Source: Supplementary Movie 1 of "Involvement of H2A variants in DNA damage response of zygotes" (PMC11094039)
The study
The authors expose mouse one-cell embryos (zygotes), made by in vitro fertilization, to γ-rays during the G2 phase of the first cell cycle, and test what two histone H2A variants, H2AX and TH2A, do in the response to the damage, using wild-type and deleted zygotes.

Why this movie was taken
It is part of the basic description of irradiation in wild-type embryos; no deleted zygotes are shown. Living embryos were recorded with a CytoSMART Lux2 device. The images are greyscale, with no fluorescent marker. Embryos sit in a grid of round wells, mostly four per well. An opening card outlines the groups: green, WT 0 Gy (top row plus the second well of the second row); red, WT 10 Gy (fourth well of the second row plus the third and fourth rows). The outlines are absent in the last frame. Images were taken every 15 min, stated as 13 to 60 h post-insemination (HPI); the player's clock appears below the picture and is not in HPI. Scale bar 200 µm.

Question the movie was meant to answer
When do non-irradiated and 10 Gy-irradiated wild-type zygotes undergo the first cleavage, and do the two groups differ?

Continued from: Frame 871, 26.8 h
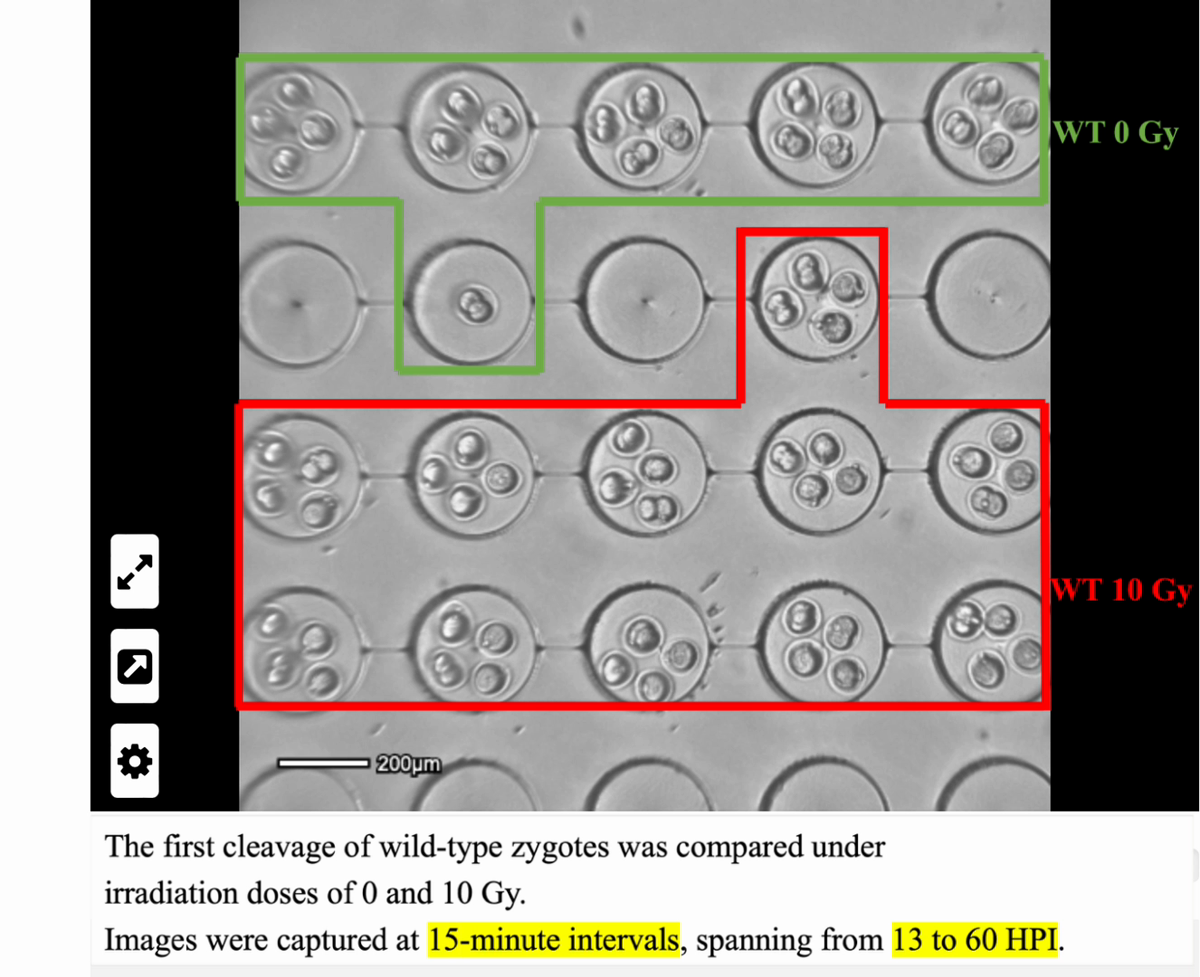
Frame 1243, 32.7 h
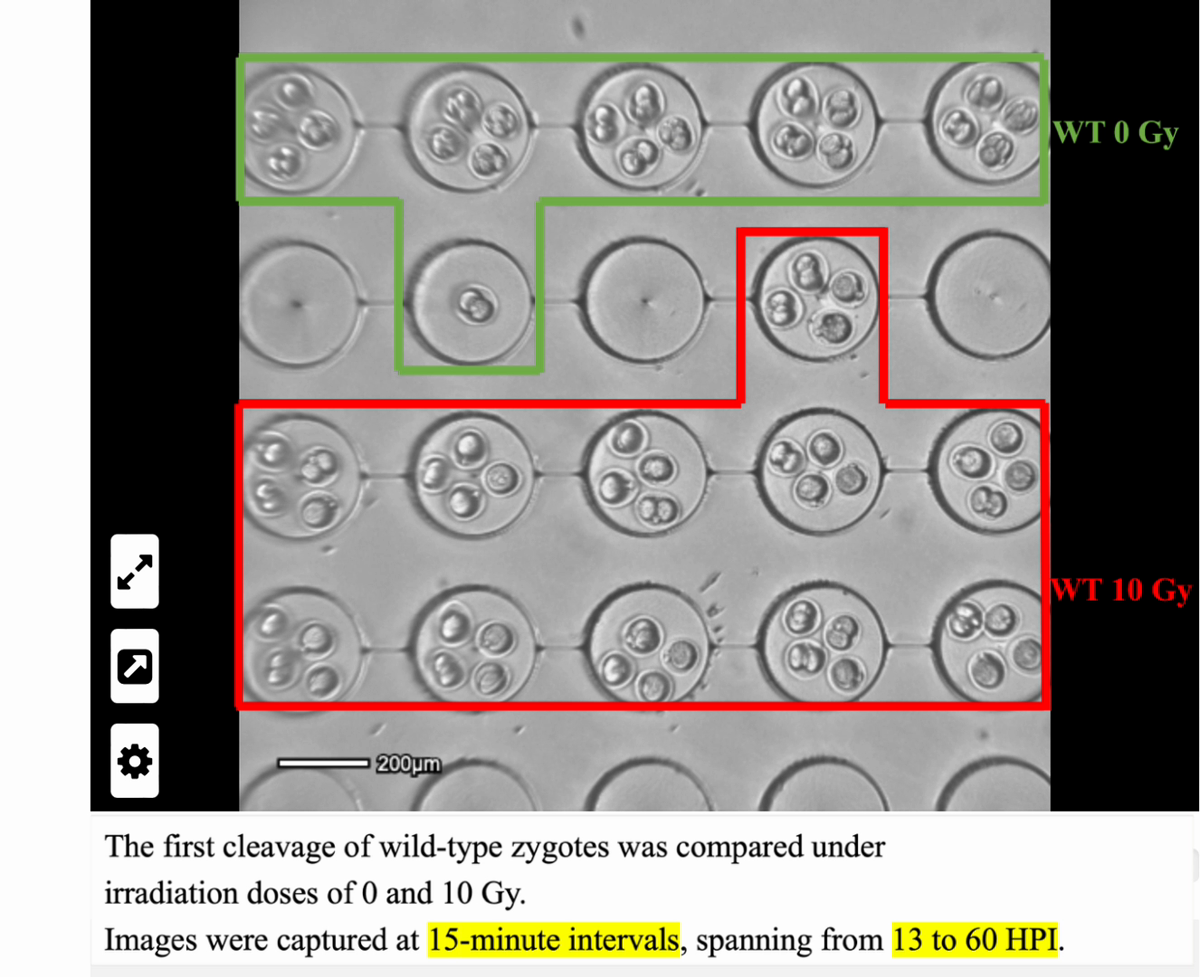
The controls enter their second mitosis, and the checkpoint hold on irradiated zygotes starts to give way at about the same time. From about 31 h the controls subdivide, and roughly half of the 21, including the whole second well, have more than two blastomeres by 32.7 h. Their second cycle therefore lasted about 17–18 hours. The solitary control is still two-celled.

Among the irradiated zygotes, no first cleavage occurs between about 22 h and 31 h. Then, near 31.5 h, a round cell in the bottom row's fourth well splits into two equal blastomeres, and another in the second well of that row cuts a furrow. These first cleavages come about 17 hours after the controls', so the long pause was not the end of release. CDK1 probably reactivated once the damage signal fell or the cells adapted to it. Because the controls are entering mitosis on their own schedule in the same hours, a maternal timer raising CDK1 activity may also have helped, though that is a guess. Most other round cells still show no furrow.

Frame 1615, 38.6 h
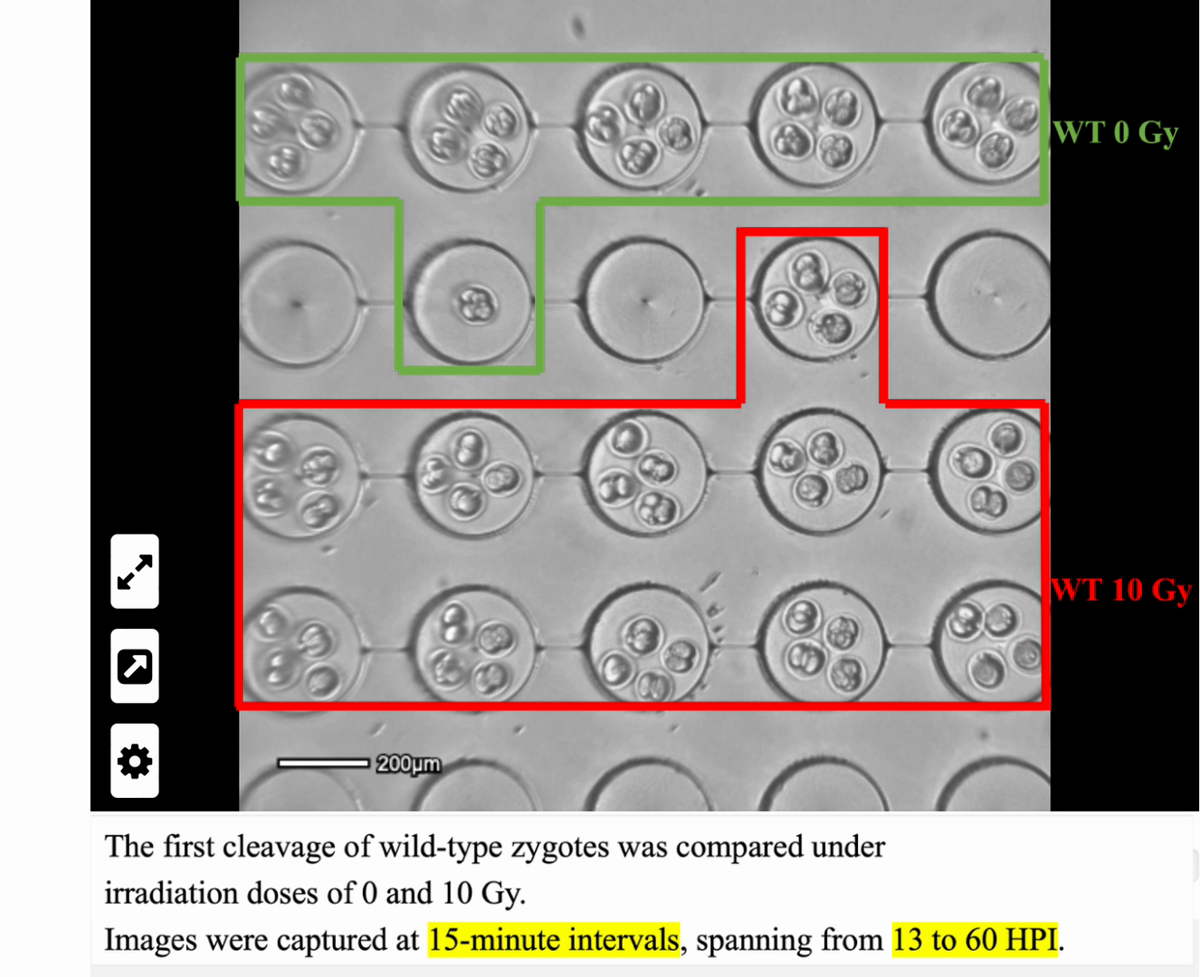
A second large batch of irradiated zygotes leaves the arrest, almost 20 h after the controls' first cleavage. About 14 of the 44 cleave for the first time between 33 and 38 h, nearly as many as in the whole first batch. Examples are two third-row embryos, in the second and fourth wells, that are round at 33.7 h and cleanly two-celled by 34.7 h, and a pair in the bottom row's third well that divide together near 37.6 h. The remainder was thus less firmly blocked than the pause implied.

The controls finish their second cleavage in these hours, the solitary one going from two cells to four between about 34.0 and 35.0 h, a cycle of about 20 h. The nine-hour gap and the overlap with the controls' second mitosis suggest that held zygotes may wait for a cytoplasmic timer to raise CDK1 activity again. Damage signalling that takes about 20 hours to fade would give the same timing.

About eight embryos from the first irradiated batch also divide again, 18–20 h after first cleavage, so a delayed first mitosis need not prevent or much lengthen the next cycle.

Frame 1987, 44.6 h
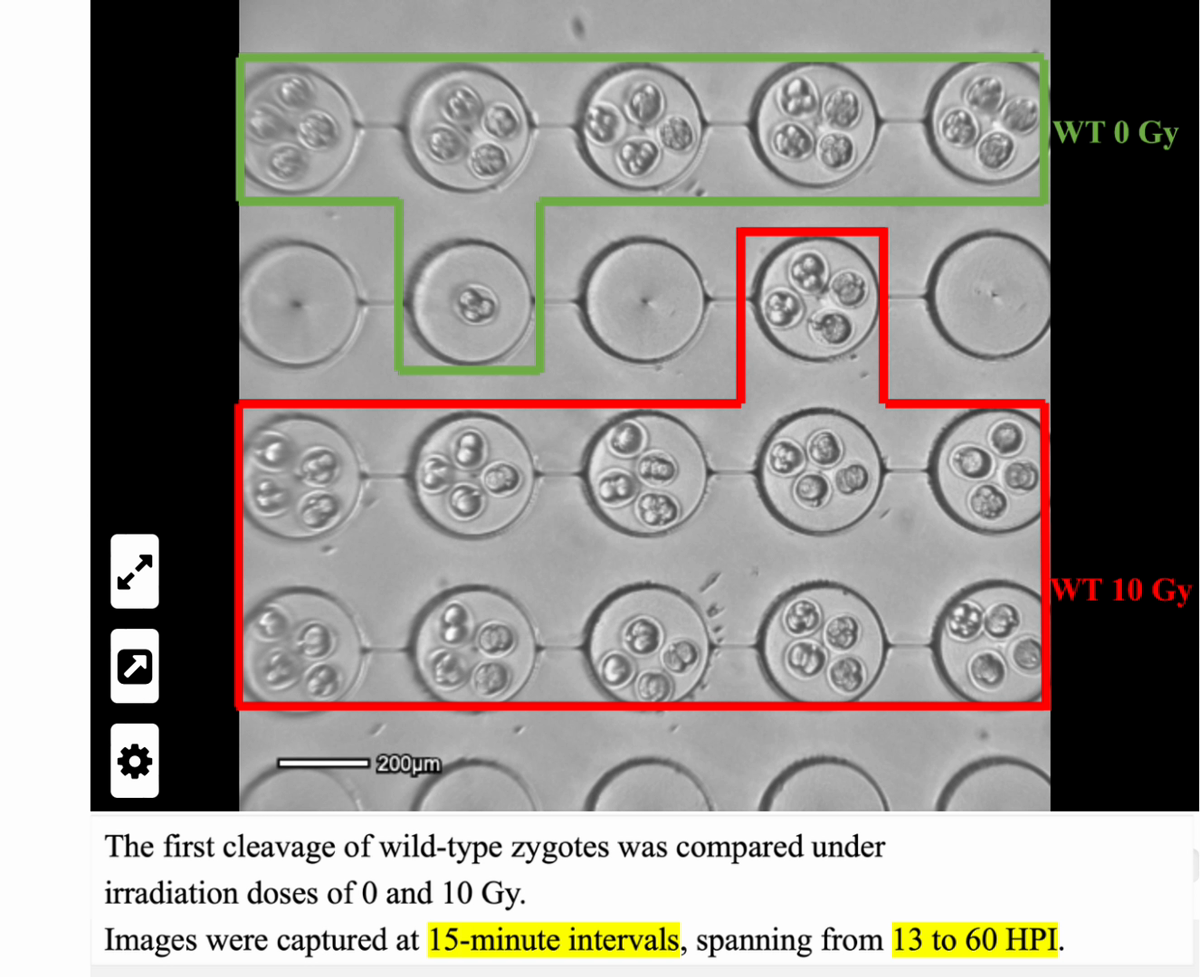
The controls move on to third cleavage while the irradiated embryos run one or more divisions behind. From about 41 h roughly half of the controls become finely subdivided, about 10–11 hours after their second cleavage, so their third cycle is much shorter than the second. The solitary control has not yet followed.

Several irradiated embryos enter second cleavage. In the second-row well, two embryos gain lobes at about 40–41 h. In the third row's last well a two-cell embryo subdivides near 42.5 h, and in the bottom row's last well another has about four blastomeres by 41.6 h. They belong to the batch that first cleaved at about 17–22 h, and their second cycle lasts about 19 h, close to the controls' 18.5 h. The first delay is therefore carried forward rather than lengthened or recovered. Two-cell mouse embryos generally need zygotic transcription to divide again, so these embryos probably activated enough of it. Division does not show that their chromosomes are intact.

A few stragglers make very late first cleavages: one in the bottom row's last well at about 39 h, another there near 42.7 h, and probably one at the edge of the third row's last well near 41 h.

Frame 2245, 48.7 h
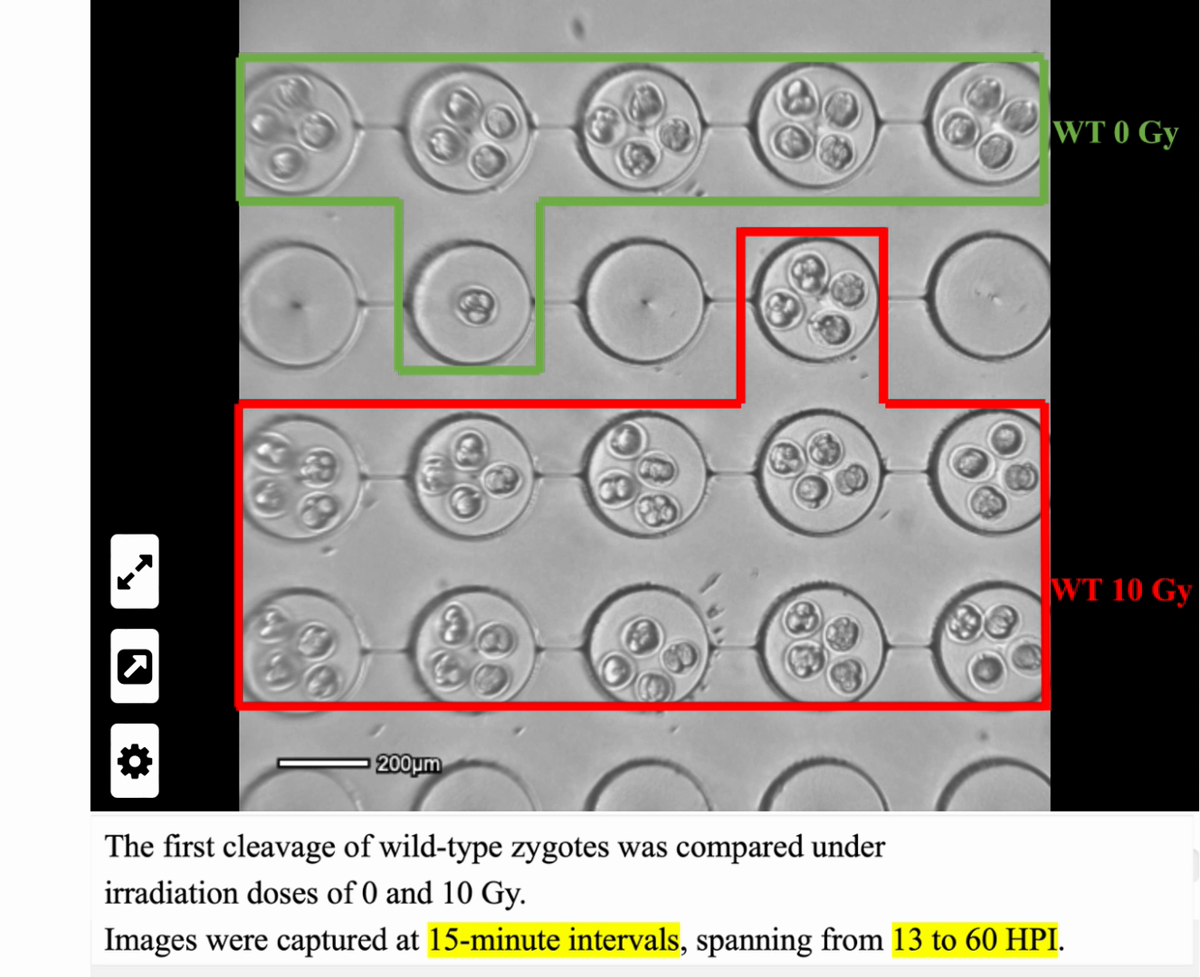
Irradiated embryos that left the arrest late now divide again, and sooner than expected. One in the bottom row's fourth well, two-celled since 31.5 h, has about four blastomeres near 46 h. Two in the third row's second well, two-celled since about 34 h, subdivide near 47–48 h, and the dumbbell-shaped embryo in the bottom row's second well follows at 48.5 h. Their second cycles last only about 13–15 h, against about 19 h in embryos released early. Residual damage has therefore not lengthened this cycle. In mouse embryos generally, the long second G2 accommodates zygotic genome activation; the late embryos may have advanced that programme while their first mitosis was held, so less waiting remained.

Most remaining controls reach third cleavage by about 47 h, and several then lose distinct lobes and look smoother. That fits early E-cadherin-driven compaction, although blastomeres cannot be counted here. One control in the fourth well keeps only a few large lobes, so slow development also occurs without irradiation.

A few irradiated cells stay round, with no clear furrow: some are probably lastingly arrested, unfertilized or unhealthy.

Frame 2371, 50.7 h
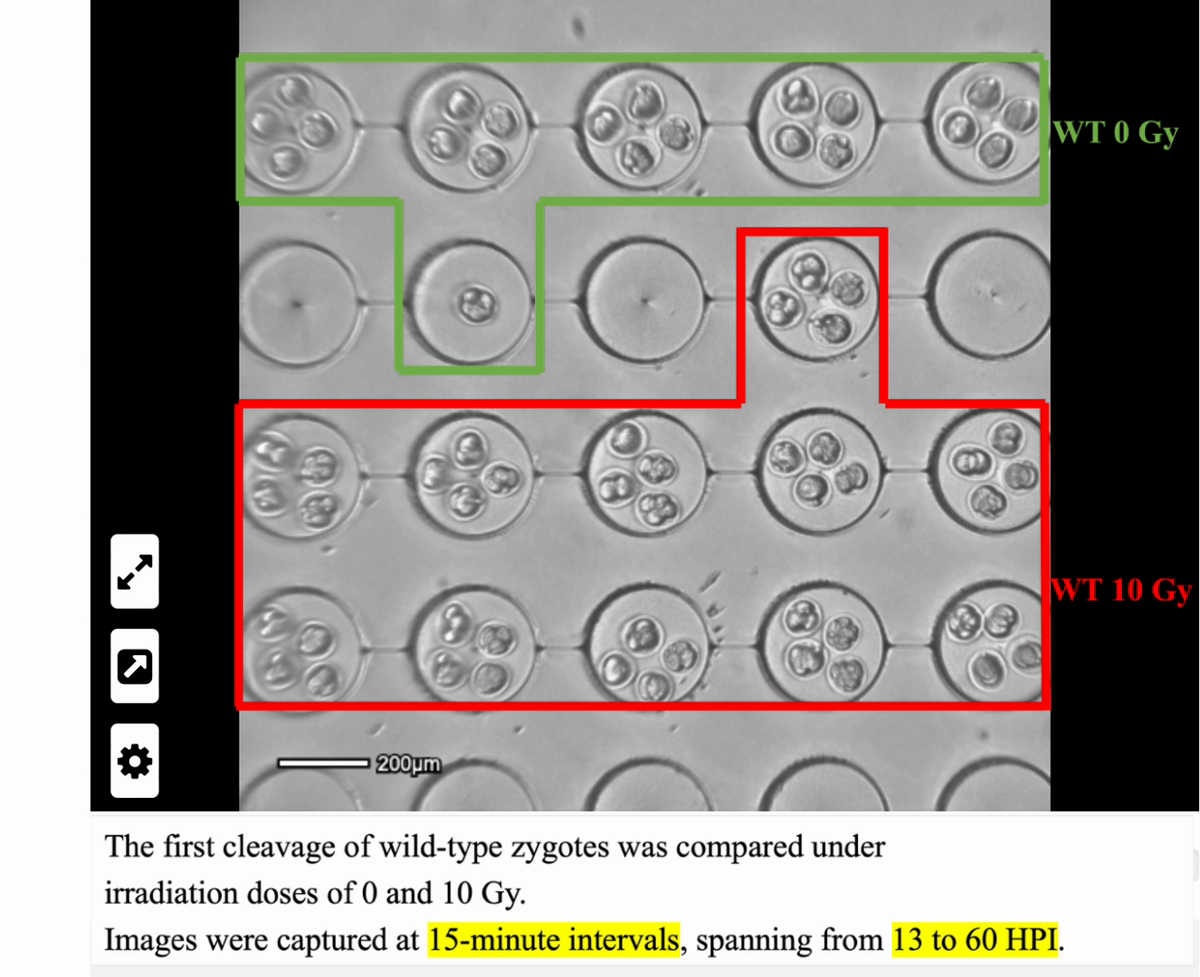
Irradiated embryos are still dividing out of step with one another, some 35 h after the controls' first cleavage. In the third row's last well, a cell that has been single throughout, rounding from about 47.5 h, has two apposed blastomeres by about 50 h. This is a very late first cleavage, so even arrests of more than a day can end, probably through late fading of, or adaptation to, the damage signal. The embryo above it becomes clearly lobed near 50.7 h; it cut its first furrow at about 34 h, so this is its second cleavage.

Other late-released embryos do the same: in the bottom row, a rounded embryo in the second well and a two-lobed one in the third both gain smaller lobes between 49.5 and 50.7 h, about 13 h after their first cleavage. One or two others remain round with no furrow.

The solitary control changes from large lobes to several smaller ones between about 49 and 50.5 h. This is probably third cleavage, some 15 h after its second, several hours behind the other controls. It shows no clear compaction.

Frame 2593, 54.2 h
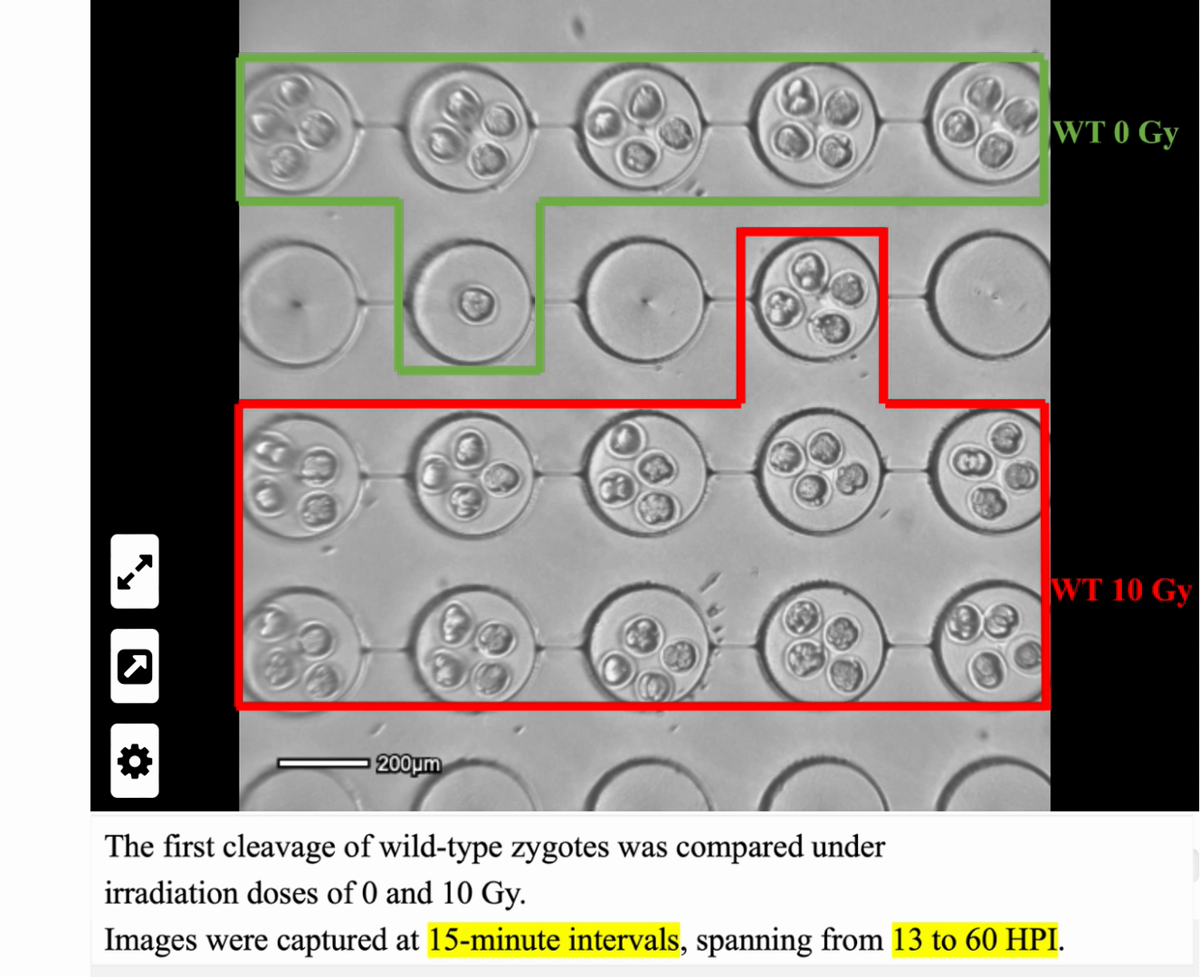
The solitary control embryo now seems to be compacting: its separate lobes at 50.7 h merge into a smoother, single mass by about 52.4 h and stay that way to 54.2 h. In mouse embryos generally, eight-cell blastomeres flatten against one another through E-cadherin adhesion, while actomyosin tension at their free surfaces rounds the whole embryo. This prepares for polarity and for separating inner from outer cells. A start roughly three hours after the change at 49.7 h supports reading that change as third cleavage, although turning or loss of focus could also hide boundaries.

Several other controls do the reverse. Two in the fourth well, smooth at 52 h, become finely knobbly near 53 h, and one in the fifth well follows by 54 h. That is about 10 h after their third cleavage, so their blastomeres are probably rounding up for the fourth, which briefly loosens the compacted outline.

The irradiated embryos mostly keep distinct lobes, including the two-celled one in the third row's last well, so they remain developmentally behind. In the bottom row's fourth well, two embryos subdivide further at about 53 h, probably a third cleavage. The few that stay round remain hard to classify as arrested, unfertilized or unhealthy.

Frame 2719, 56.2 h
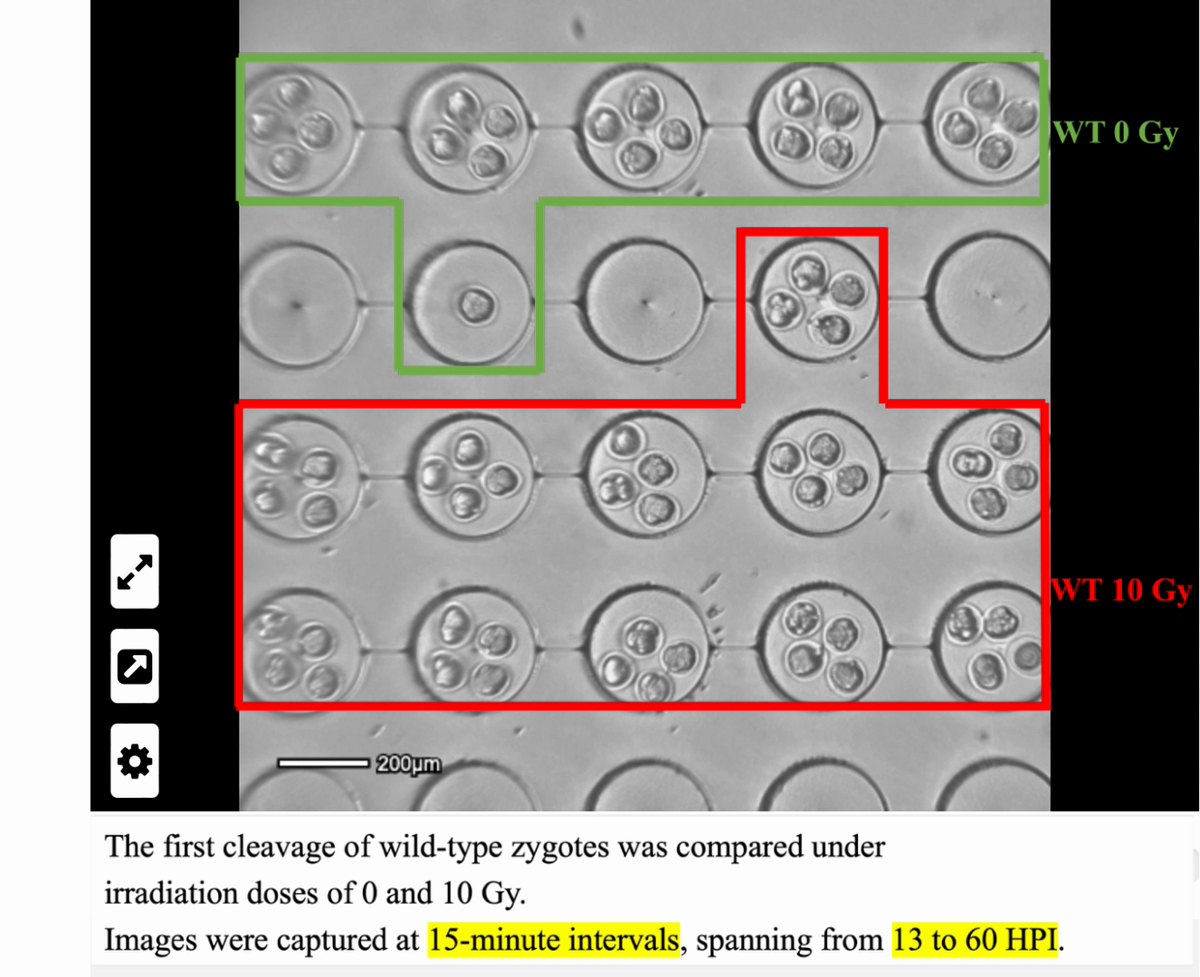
The control embryos appear to be holding or extending compaction, while the irradiated ones remain mostly lobed and out of step. The solitary control stays a smooth single mass throughout, now nearly four hours after its boundaries faded. That persistence favours sustained cell–cell adhesion over a brief turn or loss of focus. Compaction is not uniform, however: a control in the fourth well still has a knobbly outline, perhaps because its blastomeres are still dividing or have not yet flattened.

Among the irradiated embryos, the dumbbell-shaped one in the third row's fourth well becomes more irregularly lobed, and one in the bottom row's last well also looks more subdivided. These are probably delayed cleavages, though rotation or fragmentation could look similar. The pair in the third row's last well stays two-celled. If it first cleaved near 50 h, that is expected, because a second cycle of about 20 h would outlast the movie.

